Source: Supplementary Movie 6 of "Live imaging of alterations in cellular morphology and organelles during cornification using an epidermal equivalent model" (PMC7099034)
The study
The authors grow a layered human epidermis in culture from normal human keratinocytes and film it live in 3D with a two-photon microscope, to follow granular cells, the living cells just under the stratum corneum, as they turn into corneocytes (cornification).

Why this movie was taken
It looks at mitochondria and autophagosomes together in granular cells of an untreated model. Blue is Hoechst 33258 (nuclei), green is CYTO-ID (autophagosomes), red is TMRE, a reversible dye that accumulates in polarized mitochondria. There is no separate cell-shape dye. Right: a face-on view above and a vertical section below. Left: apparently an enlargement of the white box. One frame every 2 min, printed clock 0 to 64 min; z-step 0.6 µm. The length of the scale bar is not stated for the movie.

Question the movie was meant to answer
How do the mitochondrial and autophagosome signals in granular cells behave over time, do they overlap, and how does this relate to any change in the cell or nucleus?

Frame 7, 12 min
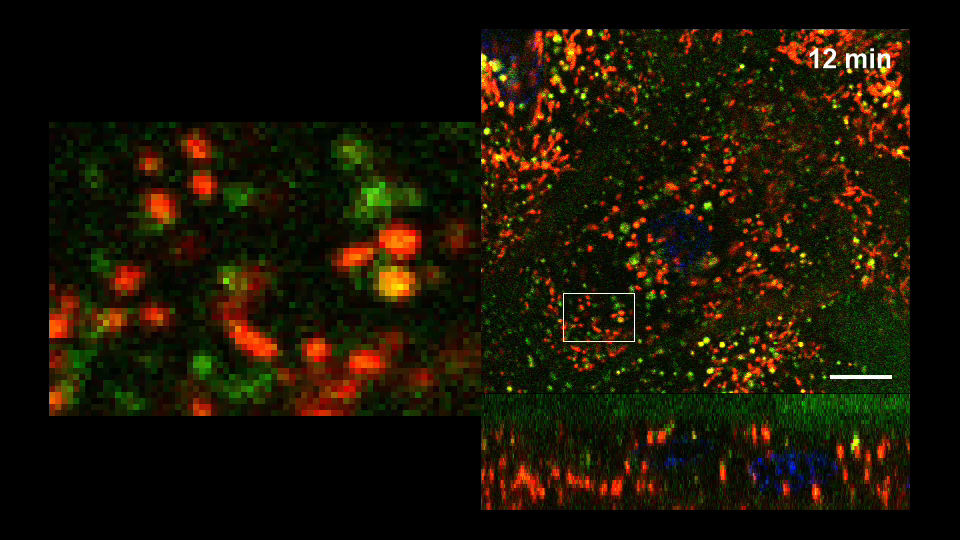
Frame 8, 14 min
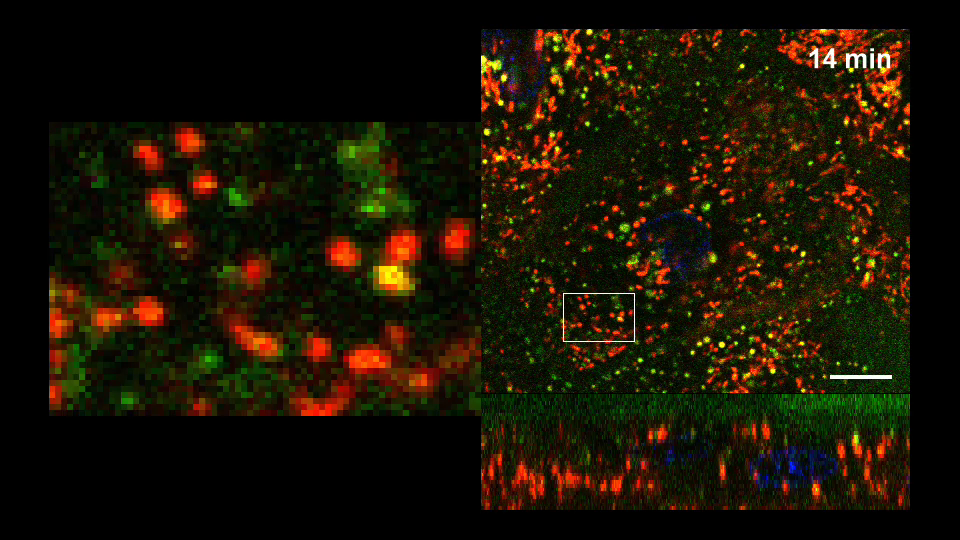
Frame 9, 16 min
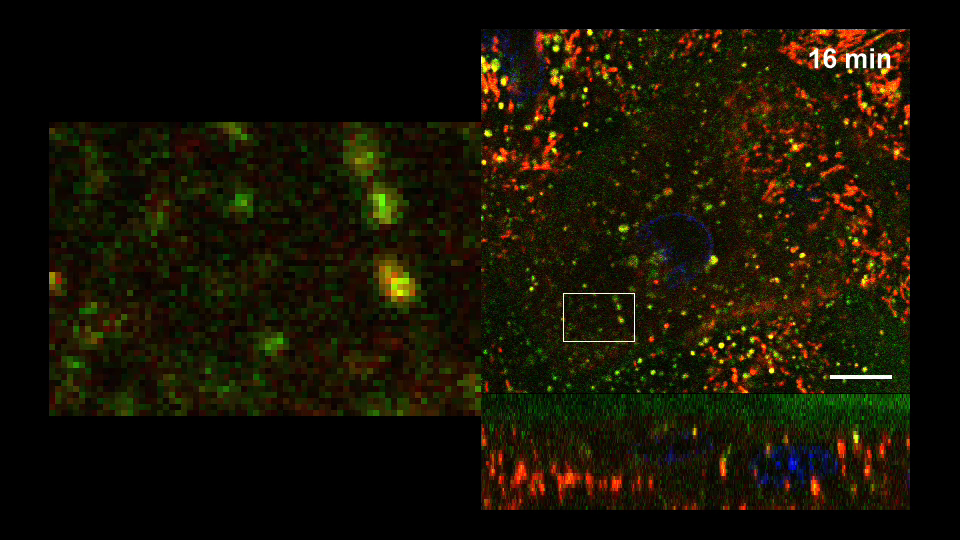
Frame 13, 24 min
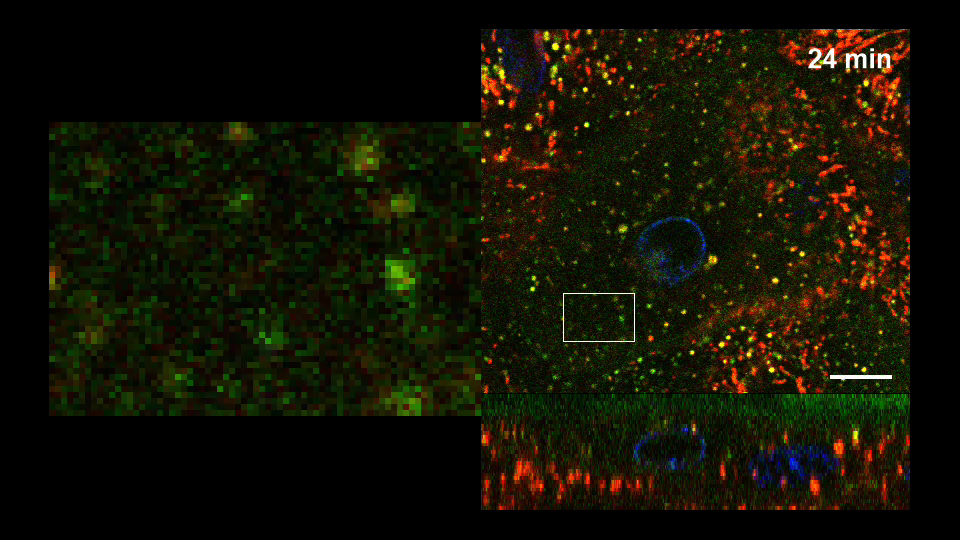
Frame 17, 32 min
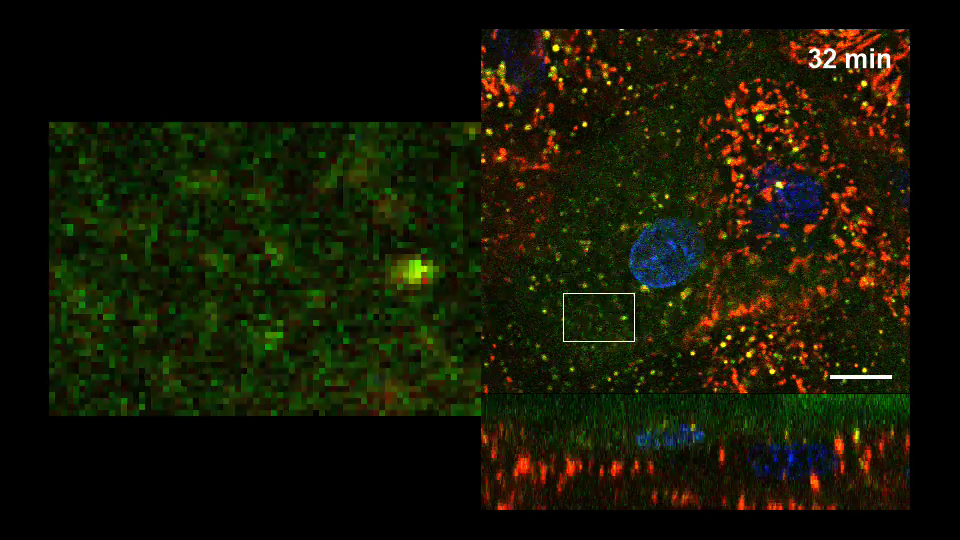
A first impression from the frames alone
The nucleus becomes a Hoechst-lined hollow shell, then deflates into a plate. Seen: after depolarization Hoechst forms a thin closed rim around a dark interior, in the vertical section as well as face-on, so the rim is not just an equatorial slice. The nucleus grows taller, then by 32 to 33 min flattens with little loss of width, and its face-on view changes from ring to filled, speckled disc. Inference: chromatin may be displaced to the envelope while the interior is dilute or filled with unstained material, and collapse then brings upper and lower chromatin layers together. Height loss at similar width means much nucleoplasm must leave. This would be deflation of a hollow nucleus rather than uniform condensation.

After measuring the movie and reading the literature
Dying skin-cell nuclei hollow out, then collapse flat
As a skin cell becomes a dead barrier cell, its DNA stain briefly lines the wall of the nucleus around a darker middle, and the nucleus then collapses into a thin bright plate; collapse was seen in all six cells checked and a clearly empty middle in vertical section in four.

The movie follows a granular cell as it becomes a corneocyte. Around mitochondrial depolarization (14-16 min) Hoechst leaves the middle of the nucleus and forms a thin closed rim with one eccentric clump, until 30 min; by 32 min it is a flat, filled, brighter plate. The rim is closed in vertical section, where interior signal reaches background, and a neighbouring nucleus stays filled in 32 of 33 frames. Slice position does not explain it.

What the movies cannot test comes first: there is no histone, lamin or free nuclear marker, so chromatin movement, the contents of the lumen and the route of loss are inferences.

Across Movies 2, 5, 7 and 11, collapse to a plate, preceded by maximum separation of the upper and lower Hoechst layers, occurs in 6 of 6 cells including this one. Face-on, the centre dims relative to the rim in 5 of 6. An unmistakably empty section occurs in 4 of 6; Movies 2 and 7 show only shallow dips. Some cells are partly hollow earlier: the filaggrin-knockdown cell is a ring from the start, and the control cell beside it already has two layers. So emptying during the event is best shown in Movie 5 and, more noisily, here, and face-on only in Movies 2 and 7.

Deflation is supported: estimated nuclear volume falls 21-61% from shell to plate in 6 of 6, in the main cell mainly by height, with little width loss. Before that the nucleus becomes taller and narrower. Whether its volume rises is unsettled, because two estimates disagree. CellTracker Green in the nucleus falls with the cytoplasm in the four cells that have it, suggesting a dilute lumen, with small Hoechst bleed-through. Hoechst signal itself roughly doubles in the main cell and Movie 2, so altered dye binding may contribute.

The paper's text reports vertical expansion, in-plane shrinkage, flattening, brightening and later DNA leakage. It does not describe the shell in the passages read, yet Fig 1c-d, Fig 2d and Supplementary Fig 5 show it plainly, while the summary scheme draws a solid nucleus. Figs 3 and 5 and Supplementary Fig 2 add nothing on it. Rapid nuclear volume loss in differentiating keratinocytes is published, 68.5% on average. What remains is a real stage that the paper pictures without comment, of modest interest, testable with H2B, lamin and a free nuclear protein in 3D.

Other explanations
1. Equatorial or off-plane slice: about 2%. Rim closed in section; neighbour filled in 32 of 33 frames. 
2. Hoechst penetration or binding change without chromatin movement: about 12%. For: section-summed Hoechst rises 1.8-fold (main) and 2.1-fold (M2) by the shell stage. Against: the interior was stained first in M2, M5 and M7, and the plate is filled afterwards. Needs an H2B reporter; not testable here. 
3. Pre-existing hollowness revealed as the stain brightens or the nucleus grows taller: about 15% as the whole story. For: both M11 cells have two layers already before (trough about 0.2-0.6), the main cell in most early frames, and the FLG cell is ring-like from the start. Against: M2, M5 and M7 start filled (trough about 0.8-1.0; face-on core/rim about 1), though axial blur could hide a lumen in a thin nucleus. 
4. Water-driven inflation, as the paper's 'expansion' suggests: not excluded; my two volume estimates disagree. 
5. Uniform condensation: does not fit the shell stage, but brightening of the plate shows compaction also occurs.

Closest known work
PMC7099034 (source, opened): same events; ring pictured but not named or measured. 
PMC8184862 (nearest other paper; passages opened): differentiating rat keratinocytes with H2B-mCherry or EGFP-lamin A shrink their nuclei within 40 min, mean volume loss 68.5% (H2B). Same: rapid nuclear volume loss before nuclear destruction. Differs: 15-20 min sampling, post-confluent culture, no marginated stage in the passages read. Left as new: only the transient hollow stage before collapse, and the source paper already pictures it. 
PMC9102150 (passages): bulk water rises in isolated mouse SG1 cells with no discernible volume change; nothing on chromatin position. 
PMC10744242 and PMC5919969 (passages): calcium rise, acidification, DNA degradation; no shell. 
PMC5378911 (not opened; abstract): chromatin margination in herpesvirus infection, a different cause. 
Ten searches found no paper naming this stage in cornification; older electron microscopy is poorly covered.

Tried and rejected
Withdrawn from my first draft: 'nuclear volume is constant during expansion' and 'protein leaks through the envelope before flattening'; the layer-separation estimate contradicts constant volume, so the leak inference has no footing. Also narrowed 'roughly half the volume' to 21-61%, and 'hollow in six of six' to 4 of 6 in section. Shell windows were chosen at the visible ring (one frame in M2, M5 and NC), so those ratios are selected extremes; a check gives frame-by-frame values (alternate frames for FLG and NC). M7 section core/rim was 1.05, not hollow by that measure. First segmentation failed on the dim early nucleus. Green in CYTO-ID movies (main, M7) was not used: it correlates with Hoechst (slopes 0.13-1.18). Saturation: about 0 in main, up to about 20% in M7 plate frames.

